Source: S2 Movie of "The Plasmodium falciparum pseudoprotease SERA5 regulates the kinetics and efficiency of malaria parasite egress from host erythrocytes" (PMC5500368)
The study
The authors delete the SERA5 gene in blood-stage P. falciparum grown in human red blood cells in culture, using a rapamycin-induced recombinase (DiCre), and ask what the protein does. SERA5 is an abundant protein of the parasitophorous vacuole, the compartment in which the parasite multiplies inside the red cell. Mature parasites (schizonts) contain daughter merozoites, which leave the cell in a process called egress.

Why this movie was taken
Many of the study's other films use schizonts first held just before egress with a reversible inhibitor of the parasite kinase PKG. Here no PKG inhibitor was used. Synchronous floxSERA5-1B6 parasites were treated with rapamycin at ring stage to delete SERA5, matured to schizonts, returned to culture, then moved to a viewing chamber at 37°C. One panel, DIC (transmitted light, no fluorescent marker), one frame every 5 s for 25 min. Clock at top left in minutes from the start of imaging; scale bar 10 µm. There is no untreated control in this movie.

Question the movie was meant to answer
How do schizonts lacking SERA5 and their merozoites look and behave around egress when no PKG inhibitor has been used?

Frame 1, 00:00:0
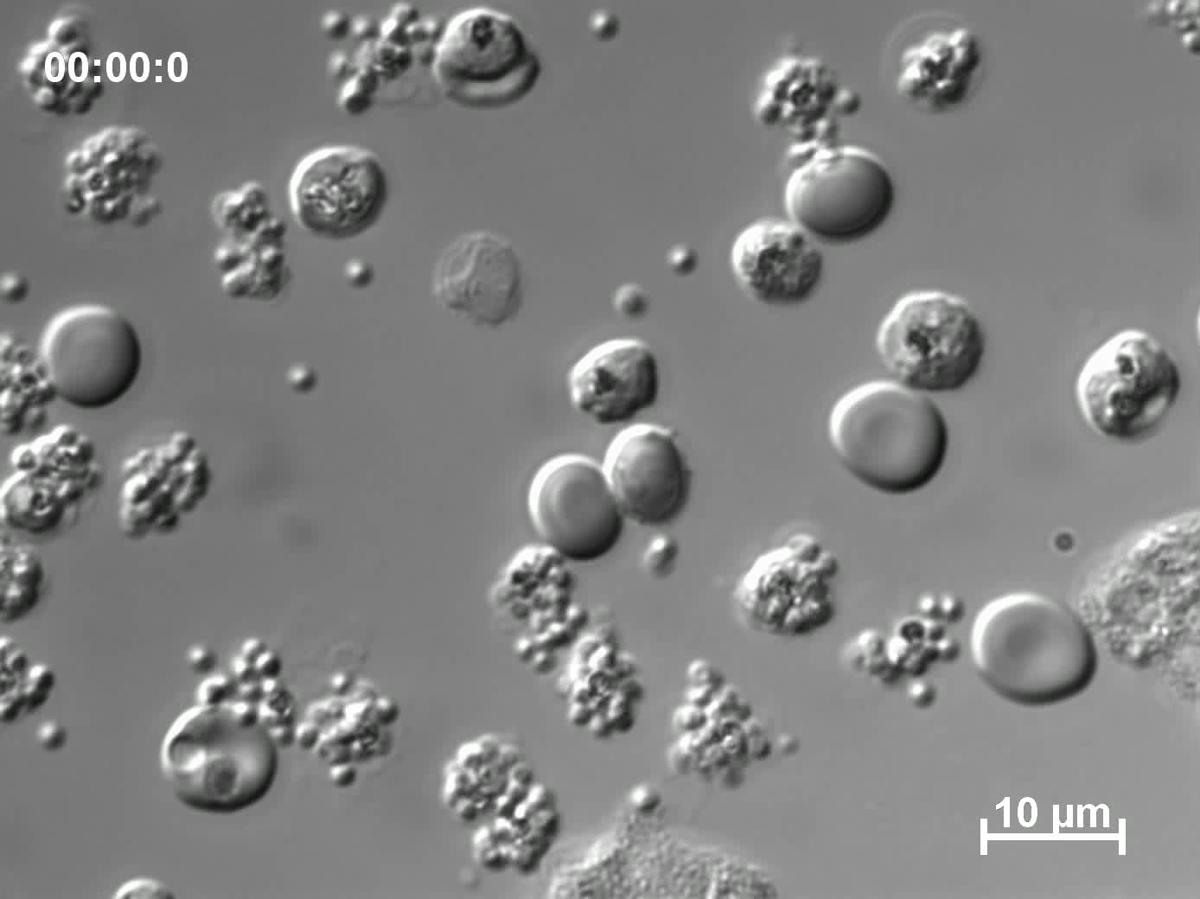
Each schizont is a *P. falciparum* parasite that has divided into some 16-30 merozoites inside a vacuole within its host red cell. From other work, egress begins when PKG triggers release of the protease SUB1 into the vacuole, where it cleaves SERA5 and other proteins. The vacuole membrane breaks first, then the red cell membrane is permeabilised and ruptures with help from its collapsing cytoskeleton. Merozoites normally scatter within seconds and invade new cells. This movie asks what happens when the vacuole lacks SERA5 and no PKG block has artificially synchronised the parasites.

The population is already at mixed stages. Several schizonts remain enclosed, with granular interiors and dark haemozoin, the crystalline waste of haemoglobin digestion, beside smooth red cells with no obvious parasite. Many others have apparently passed at least part of egress: their merozoites stand out as separate beads but remain in tight clusters, with only a few single ones free. One cluster near the top right sits inside a faint, rounded outline, probably a red cell membrane that has lost its haemoglobin but not opened fully. So dispersal looks poor, but these clusters formed before filming, and without a control one frame cannot show that SERA5 loss is responsible.

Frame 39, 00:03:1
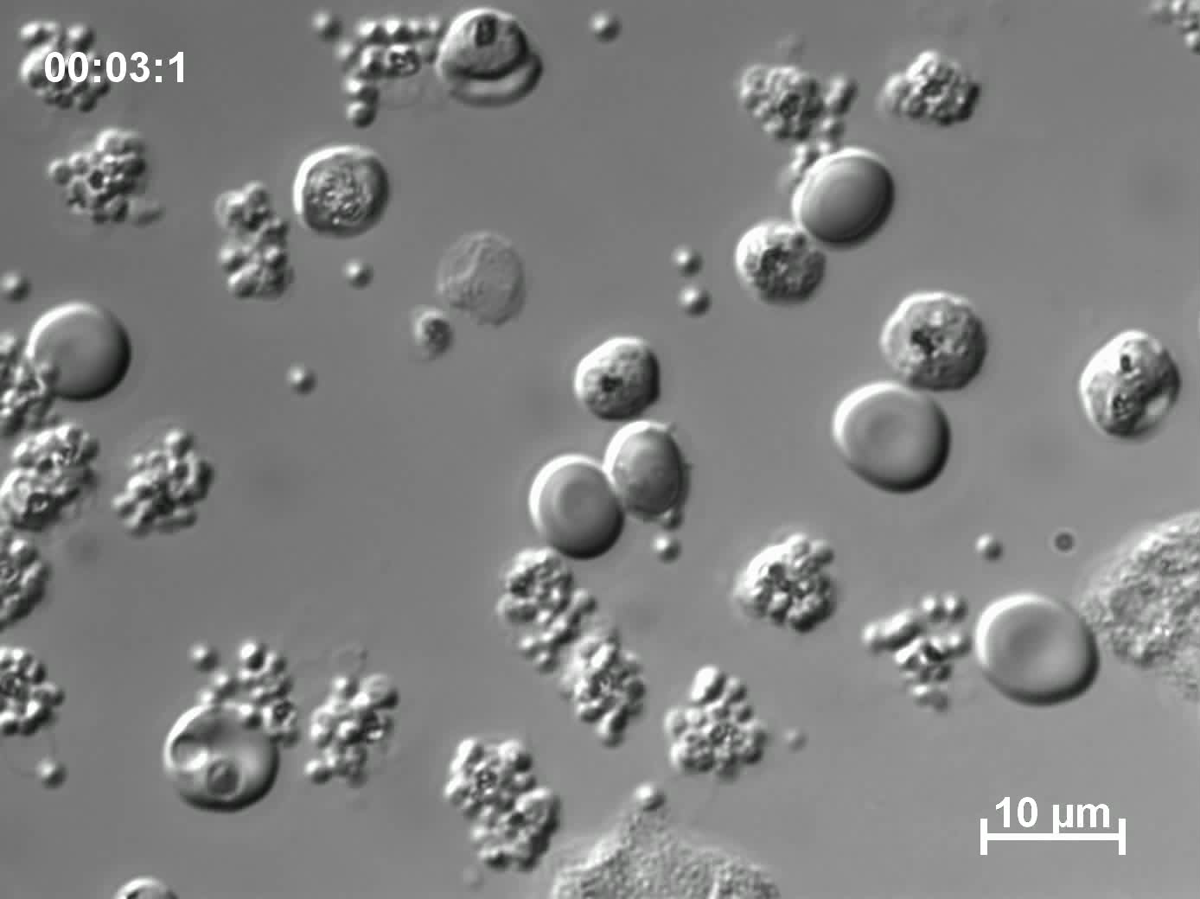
At least one late step of egress finishes here, but separation of the merozoites does not follow. The faint membrane around the cluster near the top right, which I took to be a red cell ghost, stays rounded until about 1.8 min while the merozoites turn and shift inside it, so the vacuole may already have opened. It then vanishes between two frames 5 s apart, at about 1.9 min, leaving faint wisps beside the cluster. Such a sudden change means rupture rather than slow collapse. The merozoites spread slightly but stay together more than a minute later, whereas normal merozoites scatter within seconds. Something besides an intact, rounded red cell membrane must therefore hold them, perhaps remnants of vacuole or host membrane, or direct adhesion.

The older clusters also persist through these three minutes, with merozoites jostling while mostly tethered. The few free merozoites probably just drift: merozoites can glide on a surface [PMC13212327], but they are not known to swim through fluid. None of the clearly enclosed parasites has visibly begun egress. One cluster is a small sample, and without a control SERA5 loss remains only a plausible cause.

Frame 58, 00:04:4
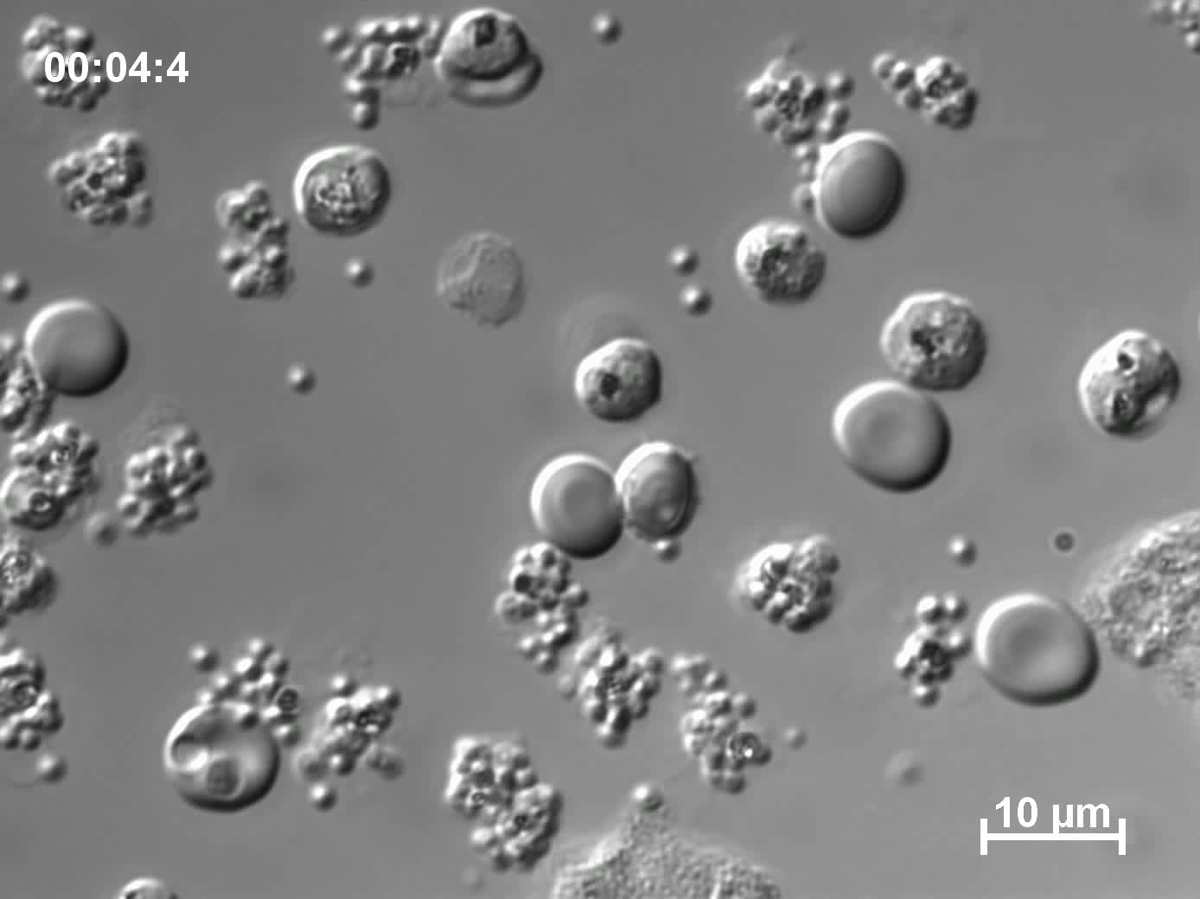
The released clusters behave as loosely linked groups whose merozoites can change places but rarely part company. The cluster below the central red cells opens from a compact rosette into a short chain, exposing a dark granule at one end, probably haemozoin in the residual body the parasite leaves behind. A cluster near the top right also extends a short row of merozoites. The one beside the large red cell at the right swings a loose arm of merozoites from one side of its anchored remainder to the other. Such flexible rearrangement suggests pliable membrane remnants or merozoite-to-merozoite adhesion, rather than an intact enclosing sac. Membrane gains support from a left-hand cluster: as its merozoites shift at about 4.3 min, a faint mottled film spreads from one edge and stays there. DIC cannot tell whether it comes from vacuole or host. Fluid motion could supply the movement.

The enclosed schizonts keep their outlines and haemozoin, so no new egress is evident. A red cell touching the upper-right merozoites tilts, and the central spiky cell keeps a merozoite at its edge. Merozoite contact can deform red cells, but passive tumbling could explain the tilt, and I see no entry.

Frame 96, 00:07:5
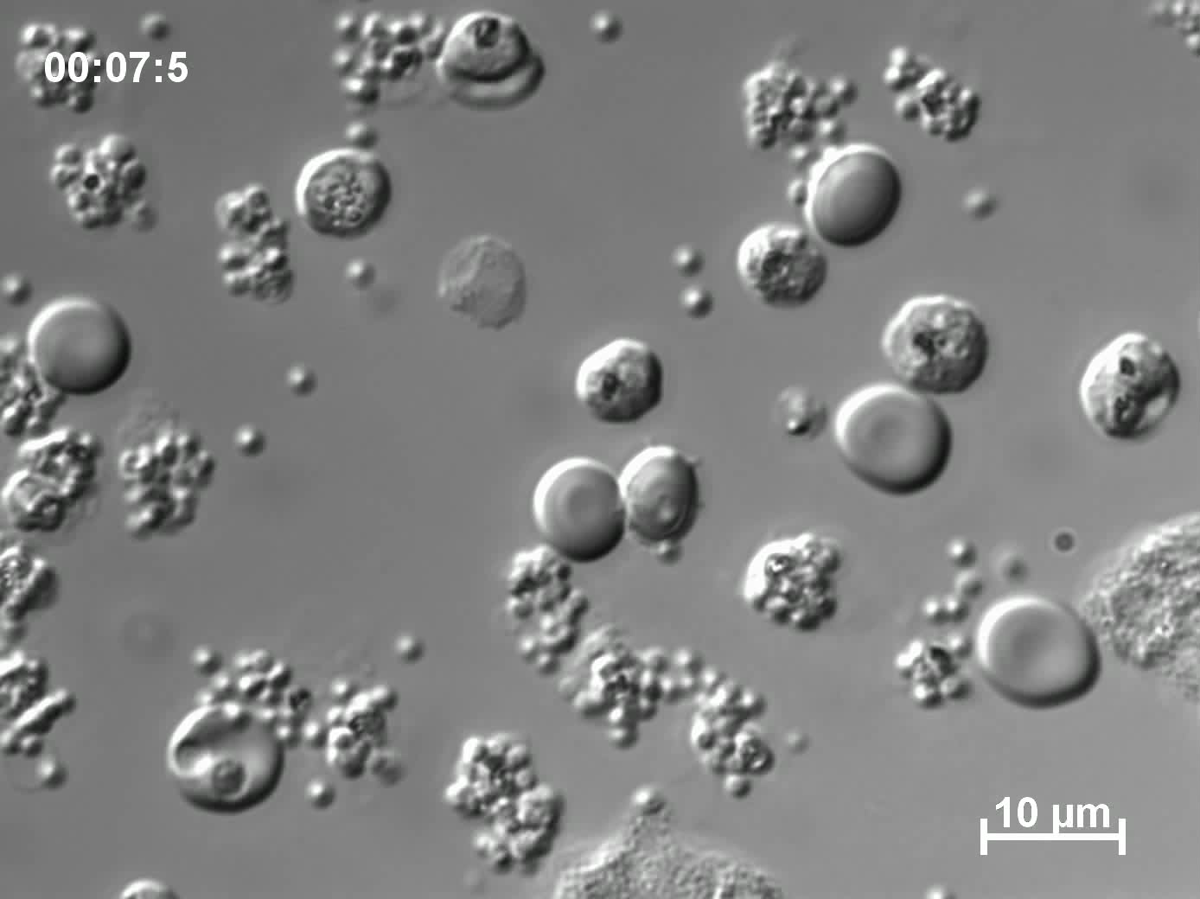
Released merozoites seem to stick to those of neighbouring groups as well as to their siblings. Below the central red cells, the extended row of one cluster touches the next cluster by about 5 min, and the bridge of merozoites persists to the end of the interval. One enclosing membrane is unlikely to explain a link between two schizonts' progeny, so adhesive merozoite surfaces or sticky membrane debris become more plausible. Simple crowding on the chamber floor could still bring them together.

The hold is flexible. Beside the large red cell at the right, a loose arm of merozoites reaches across and touches that cell from about 5.4 to 7 min, then swings back to its siblings. The arm stays tethered, and contact lasting more than a minute brings no visible entry. Single merozoites drift past out of the fluid, and a small body carrying a dark granule drifts in and settles beside a smooth red cell, probably a residual body with its haemozoin. Nothing here resembles normal scattering within seconds.

The enclosed schizonts still show no egress after nearly 8 min, and I see no convincing invasion. Without a control, that cannot be read as a SERA5 delay.

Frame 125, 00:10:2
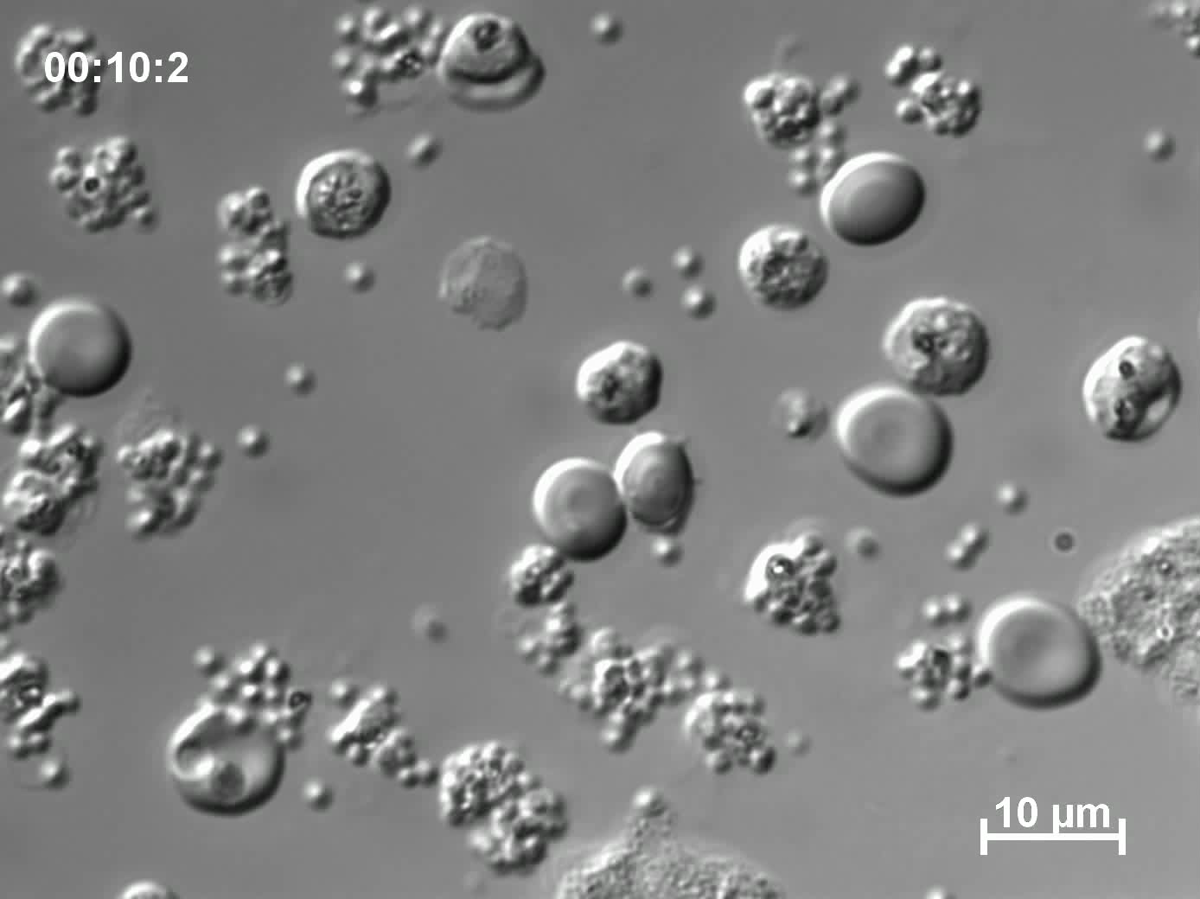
The tethers in these clusters give way between subgroups rather than all at once. The cluster below the central red cells pinches into a tight rosette and a smaller group by about 8.5 min, and the smaller group still borders the bridged neighbour. Near the lower-left infected cell, a cluster draws out toward the next one. Uneven adhesion or shreds of membrane could explain this; gentle flow probably supplies the force, since normal egress is over in seconds.

Free merozoites can also join up. Above the cluster beside the large red cell, a second single merozoite drifts in at about 9.2 min, comes to rest against one already lying there, and the two remain side by side. These two came from the fluid rather than from the cluster below, so the pairing fits sticky surfaces, although two cells settling together would look the same.

One merozoite from that cluster again touches the large red cell from about 8.7 min, and the upper-right red cell rocks with merozoites beside it. Neither contact leads to visible entry. The central spiky cell also turns and keeps its spikes; such spiking can follow invasion, but it was there from the first frame. The enclosed schizonts remain intact, so no fresh rupture tests the SERA5 question.

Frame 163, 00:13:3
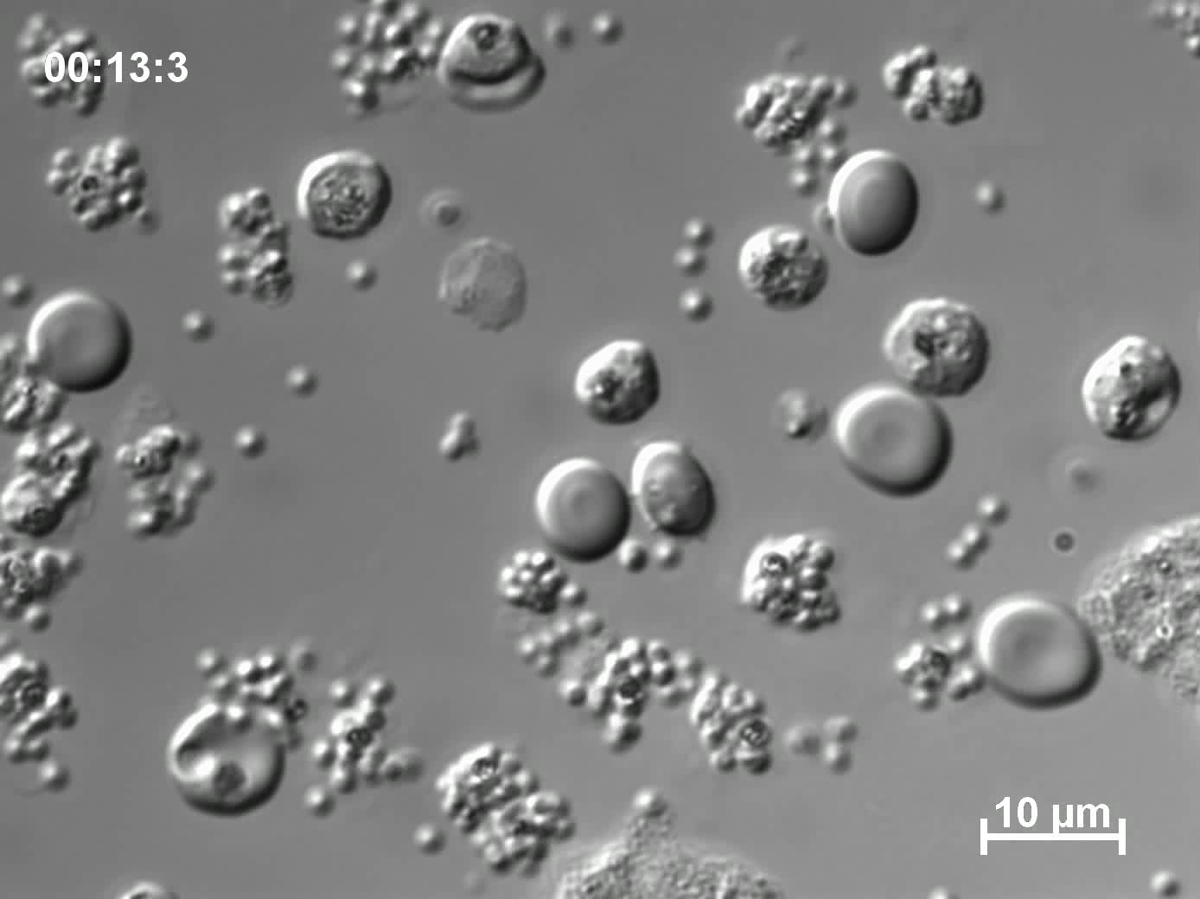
Small groups of merozoites can remain linked even when away from any cluster. A trio drifts in to the left of the central red cells, tumbling and settling into focus without coming apart; at about 12.8 to 13.1 min a pale flap seems to accompany it. That is hard to explain by crowding on the chamber floor and favours surface adhesion or a scrap of shared membrane. Not every group is linked in this way: the few merozoites now beside the far end of the bridged clusters gather there from the fluid and keep changing their spacing.

The larger tethers keep rearranging. The subgroup that pinched off the rosette briefly realigns with it, then rests against the bridged neighbour. The cluster beside the lower-left infected cell soon turns away from the next one, so its earlier stretch was a reversible swing, not progressive dispersal.

The central spiky cell rolls and shows less obvious spikes. This could be recovery from echinocytosis, but its changed orientation could also explain it. A second merozoite appears beneath the pair of red cells, yet I see no entry. The enclosed schizonts remain intact after more than 13 min.

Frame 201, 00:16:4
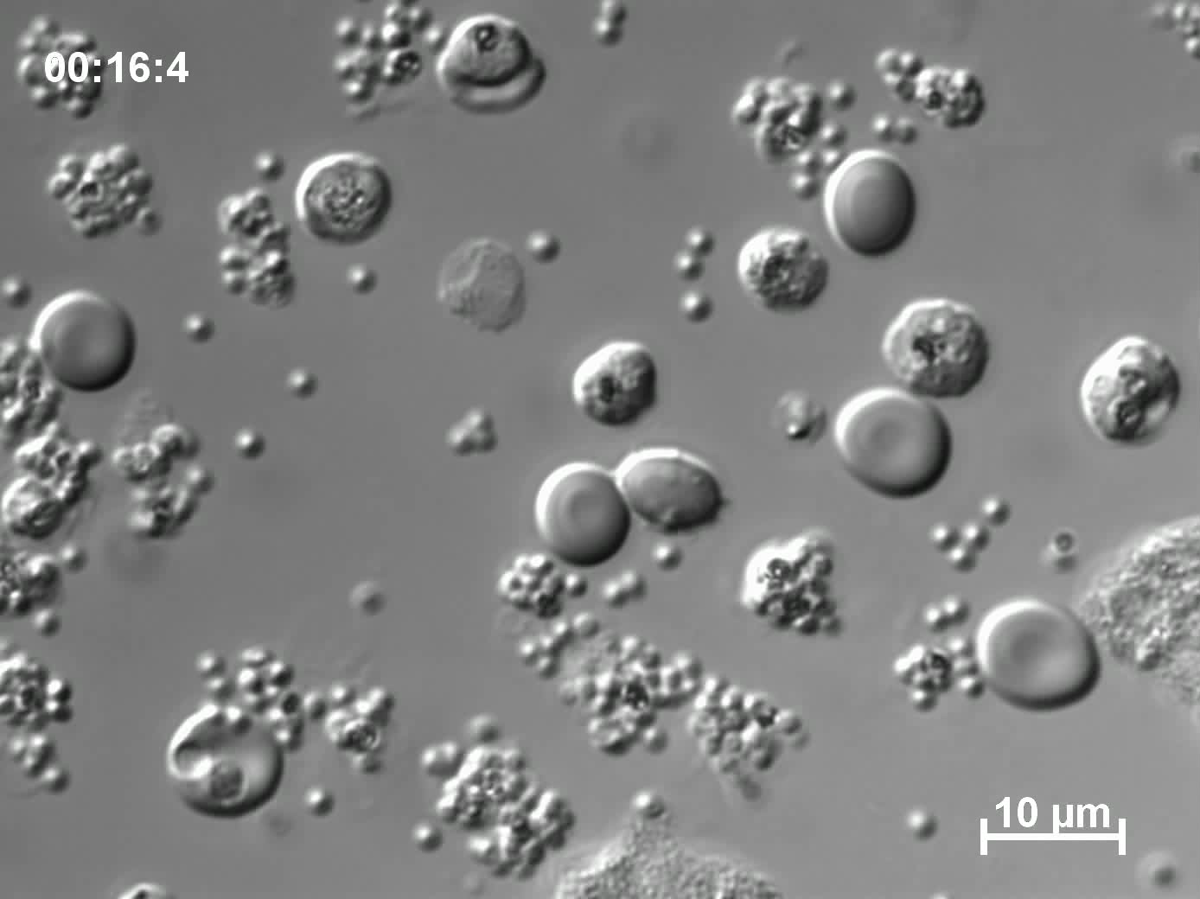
The merozoites are exchanged in small linked groups rather than dispersing as free individuals. Near the lower-left infected cell, merozoites trail from the cluster beside it and break away, and by about 16 min three or four tumble as a row between it and the next cluster. Half a minute later the row is gone and extra merozoites border that next cluster, so they may have stuck to it. The trio left of the central red cells stops travelling by about 14 min, rocks in place until about 16 min and then lies still, never separating. It has probably stuck to the chamber floor, but its earlier tumbling still supports a direct or membranous link. A faint wisp now trails from the far bridged cluster and translucent material lies within the bridge, probably host or vacuole membrane debris, although DIC cannot identify it.

The central spiky cell rocks repeatedly and its projections return to view, so their earlier fading was probably orientation, not recovery. One merozoite beneath the pair of red cells leaves their edge without visible entry. The enclosed schizonts remain intact past 16 min, so there is still no complete egress to compare.

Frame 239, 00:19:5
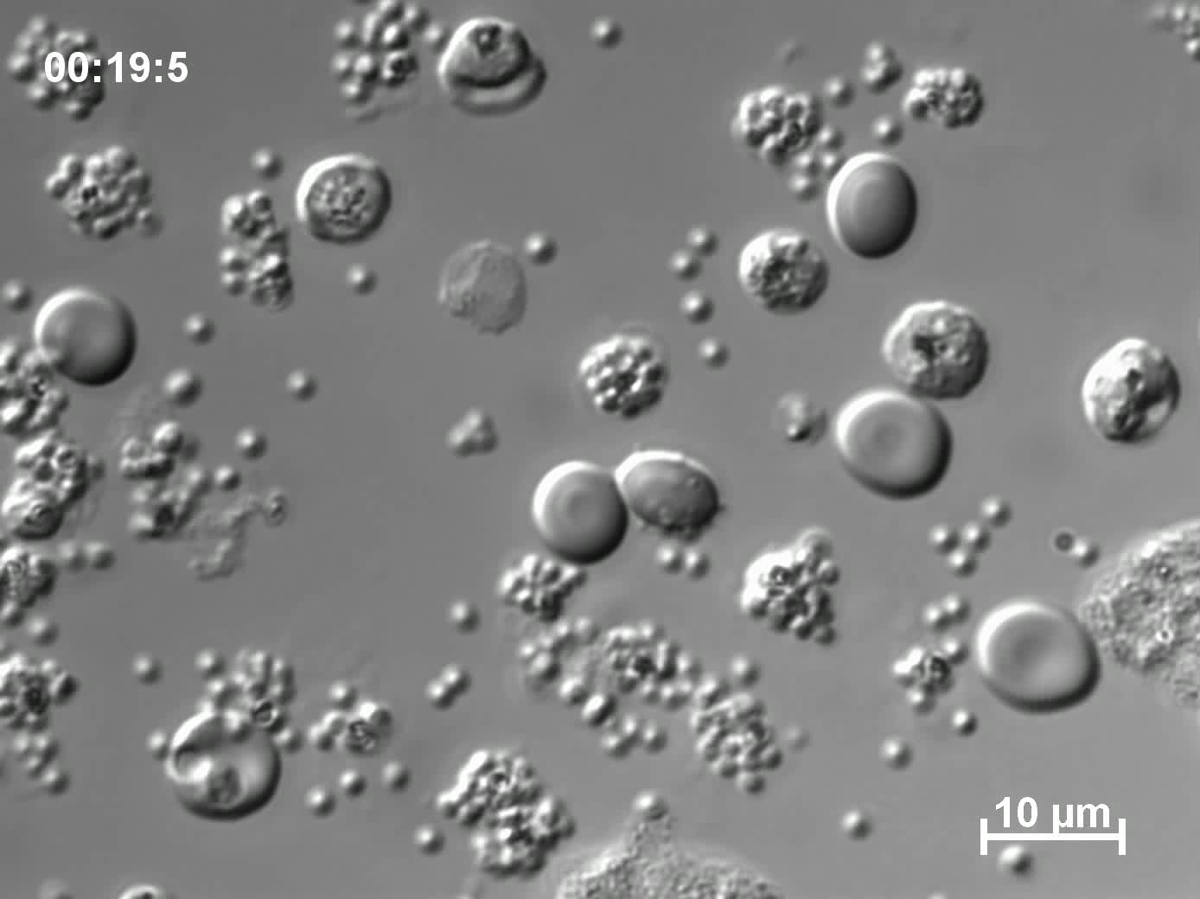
The schizont just above the central pair of red cells reaches egress, the first caught on film from an enclosed start. It keeps its refractile edge and dark haemozoin until about 17.75 min, then loses the edge within a single 5 s step, and the merozoites stand out as a rosette with a thin film billowing from one side. The red cell has ruptured or been breached widely enough to lose its contents at once. One merozoite comes away and drifts off within about 40 s. The rest stay packed for two minutes in a footprint about 6.6 µm across, against 6.8 µm before, so opening the cell gave almost no outward spread. Probably a breached or collapsed membrane still holds them, though adhesion could contribute. Poor dispersal is thus not confined to clusters formed before filming, but without a control its link to SERA5 loss remains unproven.

The bridged cluster opens around a translucent sheet with merozoites along its margin, which strengthens the case for membrane remnants as tethers. A ragged sheet of similar material drifts in from farther left, passes across the left-hand cluster and comes to rest beside it, so shed membrane can also move and snag. Two merozoites lie near the spiky red cell without visible entry; the other enclosed schizonts stay intact.

